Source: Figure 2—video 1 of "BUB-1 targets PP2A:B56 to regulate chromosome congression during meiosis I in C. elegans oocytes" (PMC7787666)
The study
The authors film fertilised oocytes dissected from C. elegans worms and ask what the phosphatase PP2A does in female meiosis and how it is regulated. PP2A has a catalytic, a scaffold and a variable regulatory subunit; PAA-1 is the worm's only scaffold subunit.

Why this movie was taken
It is part of the basic description of where the core PP2A enzyme is found. One oocyte with no depletion or mutation described carries GFP-tagged PAA-1 (tag inserted at the endogenous gene) and mCherry::histone, which marks chromosomes. Spinning-disk confocal, maximum-intensity projections. Three panels of the same oocyte: left, GFP::PAA-1 in grey (despeckled); middle, mCherry::histone in grey; right, merge with PAA-1 green and histone magenta. The printed clock is in seconds relative to metaphase I, with 0 defined as the frame just before chromosome separation is detected; it runs from -160 to 340 s. Scale bar 10 µm.

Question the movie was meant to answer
Where is PAA-1 in the oocyte during meiosis I, and does its distribution change over time?

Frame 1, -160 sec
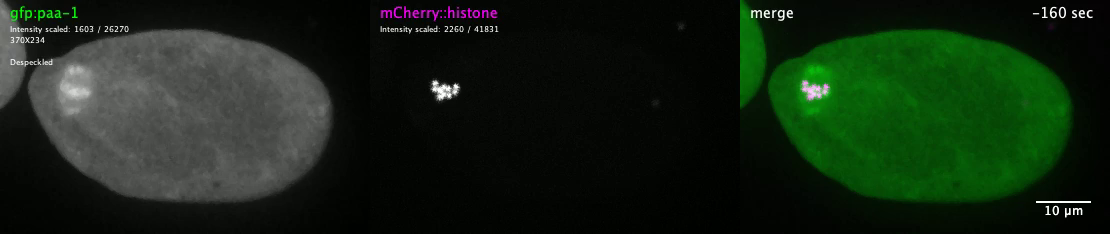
The fertilised oocyte is carrying its chromosomes through the first meiotic division on a small spindle near one end of the cell. C. elegans oocytes lack centrosomes, so motors and other microtubule-organising proteins gather microtubules into two poles. Between them, six bivalents (paired homologues) must align before cohesin is cleaved along part of each pair. The homologues then separate, and one set goes into a polar body. Kinases such as Aurora B and PLK-1 drive many of these steps, and phosphatases such as PP2A counterbalance them. PAA-1 is the scaffold that joins PP2A's catalytic subunit to a regulatory subunit, which usually directs the enzyme to its substrates. GFP::PAA-1 therefore reports where the core enzyme can assemble, though not its activity or which regulatory subunit is bound.

At -160 s the oocyte is approaching metaphase I: the histone-marked bivalents are compact and clustered, not yet in a tidy row, and no separation is visible. PAA-1 is already concentrated on the spindle, strongest in a band over the chromosomes and also at two patches on either side that are probably the poles, with weaker signal between. Much PAA-1 remains throughout the cytoplasm, a pool that could exchange with the spindle. The movie will test whether this pattern shifts as homologues separate.

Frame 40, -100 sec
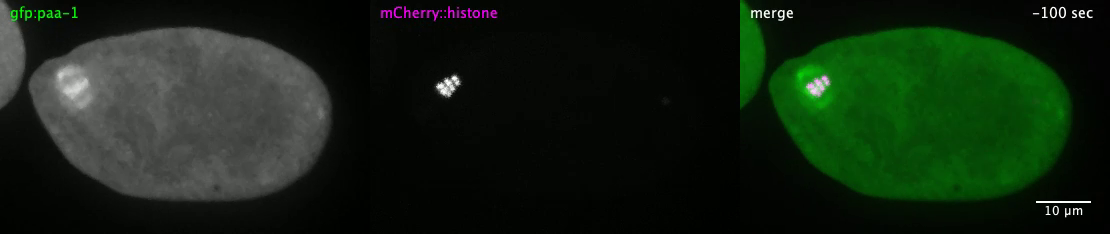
The oocyte is aligning its bivalents and turning the spindle ahead of anaphase. By -100 s, the loose cluster of histone-marked chromosomes has become a compact plate of paired lobes, probably the homologues of each bivalent facing opposite poles; they have not separated. PAA-1's central band and its two flanking zones hold their order as the whole structure turns by about 30 degrees, mostly after -140 s, which strengthens the reading that the flanking zones are poles. One pole now lies closer to the nearby cortex, and the poles have moved modestly toward the plate, from about 7 to 6.4 µm apart.

In other C. elegans work, the spindle shortens once APC/C is active and then rotates while still shortening, as dynein brings one pole to the cortex so that one chromosome set can be extruded (PMC10775986). The same process probably explains this movement, although tilt in a projection could exaggerate the shortening. PAA-1 stays enriched at both chromosomes and poles, so alignment has not required a wholesale relocation of the core scaffold. Its exact position within each bivalent is unresolved.

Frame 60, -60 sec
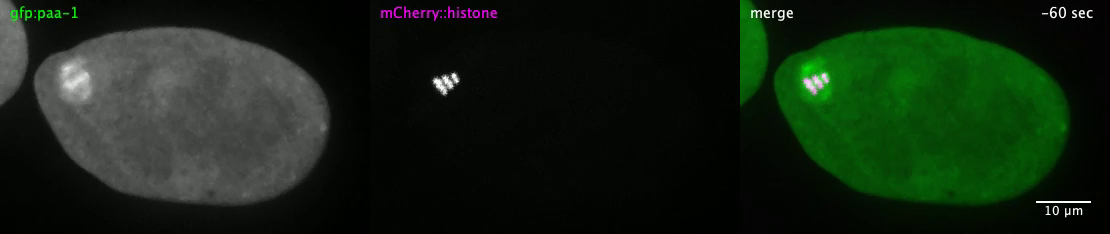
The oocyte is holding its bivalents together before anaphase while its spindle compacts a little further. The histone-marked chromosomes remain a plate, with the paired lobes of several bivalents lined up along the pole-to-pole axis and no gap opening between homologues. Turning has paused: the PAA-1 band keeps the same tilt, about 30 degrees from its starting position, from -100 to -60 s. The spindle still lies oblique to the nearest cortex.

The two poles do not behave alike. The cortex-side PAA-1 zone moves about half a micrometre toward the plate, brightens slightly to about 2.6 times the cytoplasm, and by -60 s looks broader and less focused; the inner zone stays near 3 µm from the plate and at about twice the cytoplasm. This favours some real shortening, probably as microtubules are lost or slide inward, though tilt, which would also make the poles look unequal, is not excluded. PAA-1 stays in a strong central band over the chromosomes and at both poles, above a persistent cytoplasmic pool. Core PP2A could therefore oppose kinases at both places before separation, but the scaffold alone does not show whether it is active.

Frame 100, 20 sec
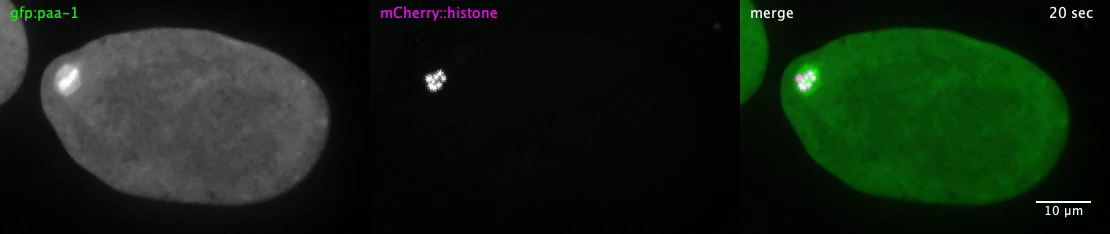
The oocyte has crossed into anaphase I: its homologues are just starting to part. The histone-marked lobes stay paired through -20 s. By 0 to 20 s they resolve into two short rows with a narrow gap, so the first movement is slight. Separase has probably cleaved the cohesin holding the homologues together, following APC/C activation.

The spindle changes most just before this. Between -60 and 0 s it turns again by about 20 degrees and its poles draw together from nearly 6 to about 4.3 µm, until at 20 s the polar PAA-1 hugs the chromosomes as a rim. The rim holds about 2.1 to 2.4 times the cytoplasmic level, as the poles did before, so the poles collapse inward without clear loss of PAA-1. In other C. elegans work, polar microtubules depolymerise until miniature poles almost touch the chromosomes by anaphase (PMC5684144).

The rim looks dim only because the central band sharpens into a brighter bar across the plate, roughly along the opening gap. Core PP2A scaffold is therefore most concentrated where the homologues part, probably on midbivalent proteins or the forming central spindle, although projection blurs the distinction from chromosome surfaces. The spindle also sits closer to the cortex, where one set could later be extruded.

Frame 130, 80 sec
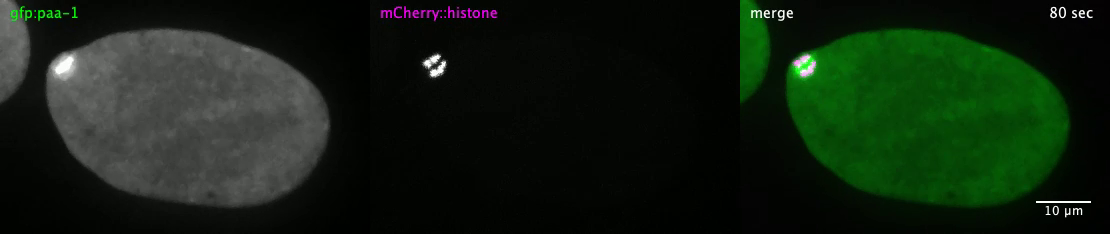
The oocyte is now pulling its homologues apart in earnest. The histone-marked sets separate only slightly up to 40 s, then resolve into two rows with a clear gap by 80 s, and one set lies against the cortex as the spindle finishes moving there, in position for later extrusion.

PAA-1 fills that gap: its bar is now shorter, thicker and very bright between the two sets, which favours material between the homologues over chromosome surfaces. Core PP2A has probably stayed with midbivalent proteins left behind as the homologues part, along with the microtubules assembling there. In other C. elegans work, such central-spindle microtubules help push the chromosomes outward, so PP2A is well placed to dephosphorylate proteins that act on them, though its activity is not shown.

The dim PAA-1 rim outside the chromosomes shrinks but persists, more obviously on the inner side, so the polar pool has not vanished completely.

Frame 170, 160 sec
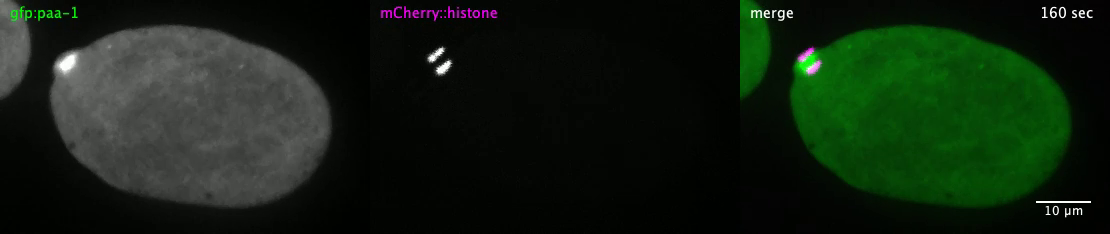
The oocyte is in mid-to-late anaphase and has begun to push its outer chromosome set out as a future polar body. The homologue sets move apart steadily, from 2.0 to 2.8 µm between centres at about 0.6 µm per minute, and tighten into two compact bars. Shallow indentations on either side of the outer set are already present at 120 s and reach about half a micrometre deep by 160 s, so the outer set now sits on a small bulge. In other C. elegans work, global cortical contraction is proposed to force the membrane out over the spindle, and a ring then constricts between the sets (PMC7571700). That probably explains this shape, but no pinching-off is visible.

PAA-1 now fills the widening gap as a thick block, while its rim outside the chromosomes fades to the level of the surrounding cytoplasm. Its edges still overlap the facing sides of both sets; at 160 s the oocyte shifts between the two channel exposures, so the apparent loss of PAA-1 from the outer set in that one time point is not a real change. Most of the scaffold stays between the sets, favouring the central spindle, possibly with former midbivalent proteins. There, PP2A could regulate proteins that organise the elongating microtubules.

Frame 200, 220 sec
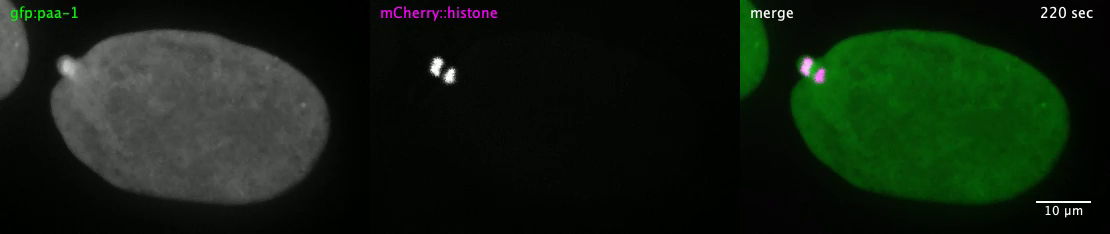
The oocyte is closing off the bulge around its outer chromosome set, and PAA-1 has begun to leave the central spindle. The histone-marked sets pass only from 2.8 to 3.0 µm apart, so separation has slowed sharply, though the turning axis may hide some of it. The bulge becomes a rounded bud as the indentations beside it deepen to well over 1 µm, leaving a narrower neck between the sets, probably because an actomyosin ring is tightening there. The sets' axis also swings with the bud. Complete scission cannot be judged.

PAA-1's block shrinks with the neck and dims from 200 s. At 220 s the gap still holds a little over twice the cytoplasmic level, so the loss is well under way but not finished. The cytoplasmic pool is unchanged, so bleaching alone is unlikely; proteins that hold PP2A are probably dispersing. One candidate is BUB-1, which in other C. elegans work sits between the homologues in early anaphase, turns diffuse and leaves the spindle in late anaphase (PMC6679583). The strongest PAA-1 signal now overlaps the outer set in the bud, with a shoulder running back through the gap and a faint haze near the inner set. It may be central-spindle material squeezed into the bud, or binding to the outer chromosomes; projection cannot distinguish these.

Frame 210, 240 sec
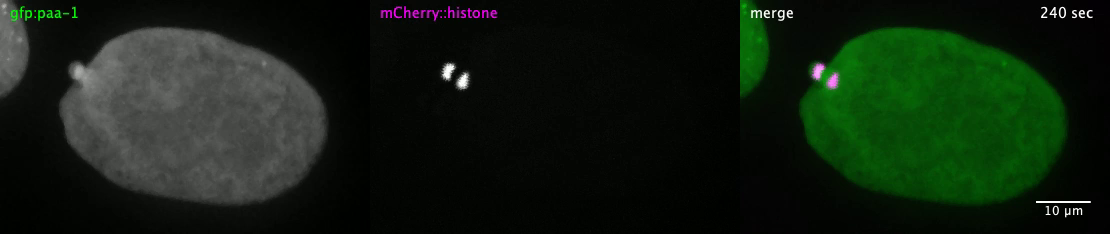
The oocyte is still separating the bud from the rest of the cell, and its PAA-1 continues to disperse. The histone-marked sets move apart again after the near-pause, by about 0.3 µm in 20 s to 3.3 µm. The outer set stays in the small round bud, and the inner set lies within the oocyte beyond the neck. The cell's end around the bud also draws inward and becomes more angular, carrying both sets with it. In other C. elegans work, the whole cortex contracts during polar body extrusion, which could explain this change, although rolling of the oocyte is possible. Scission remains unresolved.

PAA-1 weakens but still runs through the division site: its brightest focus overlaps the outer set, and a weaker stretch, nearly twice the cytoplasmic level, continues through the neck toward the inner set. A signal that spans the neck favours leftover central-spindle material pinched by the closing ring over stable binding to the outer chromosomes. The inner set shows only graded haze that fades with distance from the neck, so core PP2A has not visibly regrouped for meiosis II.

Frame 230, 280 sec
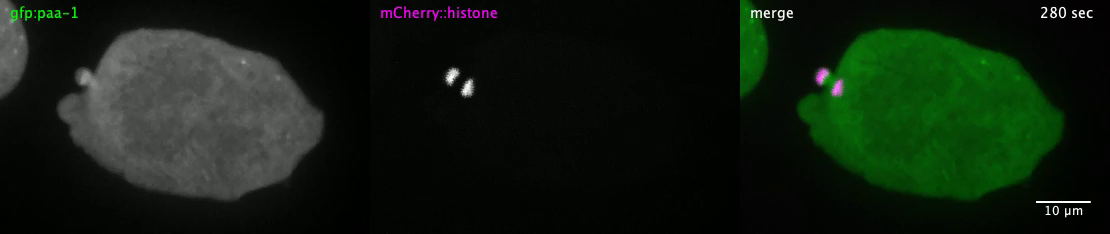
The oocyte's whole surface is now contracting while its chromosome sets keep moving apart. By 260 s the far end, smooth at 240 s, has a sharp notch. By 280 s that end is drawn to a blunt point, and a rounded, histone-free protrusion has formed beside the polar body bud; the cell's projected area has dropped by about a tenth since 240 s. Changes at both ends favour contraction across the cortex over the rolling I considered at 240 s. Actomyosin tension is probably raising internal pressure, so the surface balloons where it is weakest, as in a bleb. Cytoplasmic PAA-1 fills this protrusion without visible enrichment, so the bulge itself does not recruit it.

The histone-marked sets go from 3.3 to 3.7 µm apart, one in the bud and one inside the oocyte, at about the pace of mid anaphase. PAA-1 keeps fading but now forms two foci joined through the neck: a brighter one in the bud, on the neck-facing half of the outer set, and a weaker one just inside the oocyte. They are probably the two halves of one central-spindle remnant with the ring closing between them. The inner set itself lacks clear enrichment, so no PAA-1-marked meiosis II spindle is visible. Scission remains unresolved.

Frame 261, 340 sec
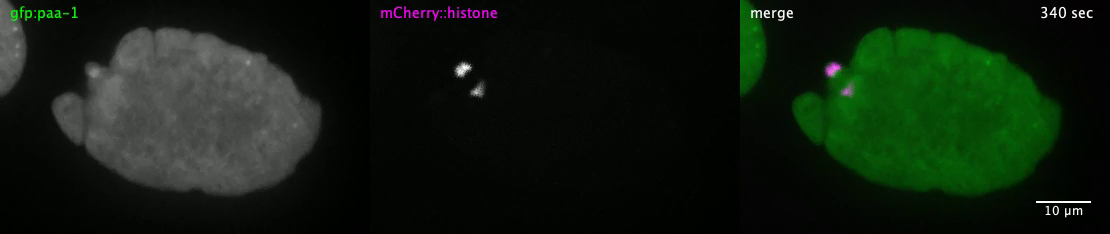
The oocyte's cortex is now folding inward at many sites while the inner chromosome set keeps drawing away from the polar body. The histone-free protrusion grows into a large lobe, and by 320 s a narrow cleft divides it from the oocyte, though a remaining connection cannot be excluded. Furrows then cut into the flank beyond the bud, one at 320 s and several by 340 s, while the far end loses its point but keeps small steps in its outline. Shifting local actomyosin contractions probably drive this; in other C. elegans oocytes, shallow ingressions form across the cortex during anaphase and polar body extrusion (PMC10569601).

The sets reach 4.4 µm apart at 320 s and about 4.8 µm at 340 s. The last value is less certain, because the inner set loses about half its histone signal between 320 and 340 s while the outer stays bright. Bleaching is therefore unlikely; the inner set may be leaving the imaged depth or loosening.

The PAA-1 strand through the neck is faint at 300 s and gone by 320 s, leaving a fading focus in the bud, so the link across the neck has been lost even though the membrane itself is not resolved. Only a faint haze lies beside the inner set, too weak to call a meiosis II spindle. Across meiosis I, PAA-1 thus moved from chromosomes and poles to the space between homologues, then gradually dispersed.

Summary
The oocyte halves its homologues on an acentrosomal spindle, where phosphatases such as PP2A counter the kinases driving division. From -160 to -60 s its bivalents gather into a plate while the spindle turns and appears to shorten. PAA-1, PP2A's scaffold, marks the chromosome region and both poles. From -60 to 0 s the spindle turns again and its poles close to about 4.3 µm. Homologues begin to part at 0 to 20 s, probably after separase cleaves cohesin. By 80 s they are 2 µm apart, one set lies at the cortex, and PAA-1 concentrates between the sets, where central-spindle microtubules probably assemble. By 160 s the outer set sits in a cortical bulge, which narrows into a bud by 220 s as separation slows near 3 µm; the sets then move on to more than 4 µm. PAA-1 fades gradually from about 180 s, bridging the neck as a thin remnant until about 300 s. From 240 s the whole cortex contracts and folds, probably through actomyosin. Complete scission was not resolved.

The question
PAA-1 is on the meiosis I spindle, above a persistent cytoplasmic pool, and its distribution clearly changes. At -160 and -60 s it is enriched over the chromosomes and at two flanking zones, probably the poles. Toward anaphase onset the polar zones keep their brightness but collapse onto the chromosomes, while the central signal sharpens and brightens; at 80 and 160 s PAA-1 fills the space between the homologue sets. At 220 s the gap still holds about twice the cytoplasmic level, and by 340 s only a weak focus in the bud remains. The movie answers clearly at the level of spindle regions, in one oocyte. It answers only partly at finer scale: projection hides the position within bivalents, the brightest PAA-1 saturates the display from -20 to 180 s, and without a microtubule marker poles and central spindle are inferred. PP2A activity and regulatory subunits are not shown.

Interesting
First, PAA-1 leaves the central spindle gradually, from about 180 to 320 s, while the neck narrows. Another wild-type oocyte from the study loses it over a similarly long period. BUB-1 also leaves the spindle in late anaphase (PMC6679583), so loss of such an anchor is plausible. I am confident of the gradual loss, not of the cause. Imaging PAA-1 with tubulin and BUB-1, and blocking ring closure, would test it.

Second, the poles collapse inward before the homologues part without clear loss of their PAA-1. In another wild-type oocyte from the study the pole protein ASPM-1 converges in the same way, so I am fairly confident of the collapse. Whether PAA-1 then passes from the poles to the central pool is unknown; photoconverting polar PAA-1 alongside a pole marker would show it.

Third, the cortex contracts far from the spindle, and a histone-free lobe grows beside the bud. Global actomyosin tension is likely. Lobes near the bud also appear in other dissected wild-type oocytes from the study, so this is not a peculiarity of one cell, but stress from dissection or mounting could exaggerate them. Imaging myosin in utero and lowering contractility would test this.

